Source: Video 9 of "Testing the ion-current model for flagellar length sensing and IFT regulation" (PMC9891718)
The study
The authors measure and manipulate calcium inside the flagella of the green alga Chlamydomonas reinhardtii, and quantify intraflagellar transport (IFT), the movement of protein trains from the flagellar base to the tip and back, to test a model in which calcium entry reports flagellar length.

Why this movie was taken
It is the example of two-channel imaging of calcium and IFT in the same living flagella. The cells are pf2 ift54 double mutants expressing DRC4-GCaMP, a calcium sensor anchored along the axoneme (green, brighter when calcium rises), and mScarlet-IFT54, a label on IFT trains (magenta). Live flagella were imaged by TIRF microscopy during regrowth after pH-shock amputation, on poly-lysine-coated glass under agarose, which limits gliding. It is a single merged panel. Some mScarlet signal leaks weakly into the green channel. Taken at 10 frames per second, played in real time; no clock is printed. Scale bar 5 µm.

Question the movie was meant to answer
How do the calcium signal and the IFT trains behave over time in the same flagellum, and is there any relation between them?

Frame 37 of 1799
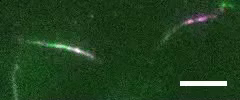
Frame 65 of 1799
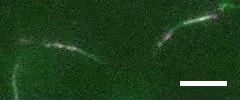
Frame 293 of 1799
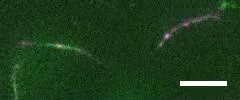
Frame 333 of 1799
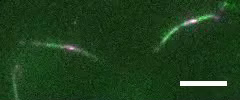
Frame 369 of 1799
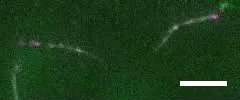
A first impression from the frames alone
Long-stalled IFT54 patches leave with a calcium spike, and part runs inward at nearly 2 µm/s. Three times in the left flagellum (about 3, 103 and 164 s) a stationary patch on the shaft disappeared within 1 to 2 s of a GCaMP rise, with a fast inward run. Known calcium control of coupling between IFT and adhesive membrane proteins could explain the loosening. The inward departure from mid-shaft is less expected, because anterograde trains normally convert at the tip. Either the stalled material was already retrograde, held by adhesion, or trains turned around early. A right-flagellum load survived the 159 s spike, so the effect is conditional.

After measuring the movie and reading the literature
Calcium spikes can free stalled transport trains
In one of two algal flagella measured, three stalled clumps of transport trains were partly or mostly swept back toward the cell with a calcium spike, a result the authors already report, and the evidence favours trains that were already heading home when they got stuck.

The first reader's sighting is real in one flagellum, and its core is a result of the source paper.

The limits come first. In the left flagellum 3 of 3 spikes meeting a large stalled load released part or most of it, but 0 of 9 did in the right. Against shifted spike times the left effect has p=0.006, yet it rests on the 3.6 and 103.5 s events: dropping either gives p of 0.07 to 0.09. Cause cannot be tested here; EGTA or adhesion mutants with both channels are missing.

What is seen: stationary IFT54 fell 58%, 63% and 28% around the spikes at 3.6, 103.5 and 164.1 s, with inward streaks at about 1.9 to 2.4 µm/s, ordinary retrograde speed. None of 85 overlapping loaded samples away from left spikes showed such a loss.

Where did the inward material come from? While the long patch stood, retrograde signal below it was 0.56 to 0.62 of that above, against 0.89 to 2.03 at other times, whereas anterograde passage stayed within its usual range. Retrograde trains were being caught. The left tip also crept outward by about 0.3 to 0.4 µm as the patch grew and returned after release, while other objects stayed put. Dynein held to the glass should push a flagellum tip-first, as in known gliding (PMC3679542). So I favour the reader's first alternative, stalled material already retrograde, over early turnaround. Adhesion is inferred. The tip evidence at 164 s is weak, and the right tip then moved the opposite way from slip-back.

Nor are the patches purely retrograde. The proximal patch at 3 s moved outward, and a piece left outward about a second before the main 103.5 s spike. An inward leg also left at 73 to 75 s without a spike. Some early turnaround, or release before calcium, remains possible.

The paper says that paused, mostly retrograde trains accumulate without calcium and restart with influx, and quantifies 29 bursts. Figure 7 and its supplement show this in other flagella, and two of four supplement examples show the tip dropping at the spike. Figure 6A plots Video 9, matching the right flagellum. What is left is a small, single-flagellum mechanical detail.

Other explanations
1. Early, mid-shaft turnaround of anterograde trains contributes notably (about 12%). For: anterograde trains merge into the patch at 88-91 s and an inward leg starts about 2.3 µm from the tip at 73 s. Against: retrograde traffic missing below the patch, anterograde passage in its usual range, tipward creep. Overlap within the blur prevents exclusion.
2. Coincidence (about 5%): p=0.006, but two events carry it and dropping either gives 0.07-0.09. The independent published examples make coincidence less likely.
3. Bleed-through (under 2%): IFT signal falls while green rises, and material moves.
4. Focus change (about 3%): would dim the segment, but IFT leaves as moving streaks while GCaMP brightens.
5. Movement first, calcium second (about 15% for at least one event): a piece left about 1 s before the main 103.5 s spike, with small local green rises from 102.6 s; at 3 s fading and local green rise both began at 2.7-3.0 s. Order is unresolved at 0.3 s sampling.

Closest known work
Nearest: PMC9891718 (source, opened): same release, direction and proposed mechanism, with 29 bursts. Left as new: only the outward release of part of a patch and the tip slip-back measured in one flagellum, the latter visible in its supplement.
PMC3679542 (Shih et al. 2013, opened): calcium-dependent coupling of IFT trains to membrane glycoproteins; paused retrograde trains start tip-first gliding, which stops when they resume; paused anterograde trains do not start it. Differs: calcium was varied in the medium, not imaged as spikes, in the passages read.
PMC5662288 (Chien et al. 2017, opened): conversion at the tip, no calcium release.
PMC9454703 (review, opened): calcium-dependent kinase in turnaround.
Collingridge et al. 2013 and Fort et al. 2021 were not found by search and are known to me only as cited by the source.

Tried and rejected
Roadblock to anterograde trains: rejected, passage is within its usual range. Effect general to both flagella: not supported, 0 of 9 loaded right spikes and p=0.20; smaller loads and bursts may explain this (untested). Unusually fast runs: rejected. Stage drift: rejected with two reference objects. Fixed-threshold tip edge: depends on brightness (28 frames excluded; failed before 103.5 s), replaced by a normalised edge. KAP-GFP movies as controls: unsuitable. Thresholds, load cutoff (1500 a.u.), 28% criterion and the 5 s isolation rule were my choices, the 28% one made after seeing the events.

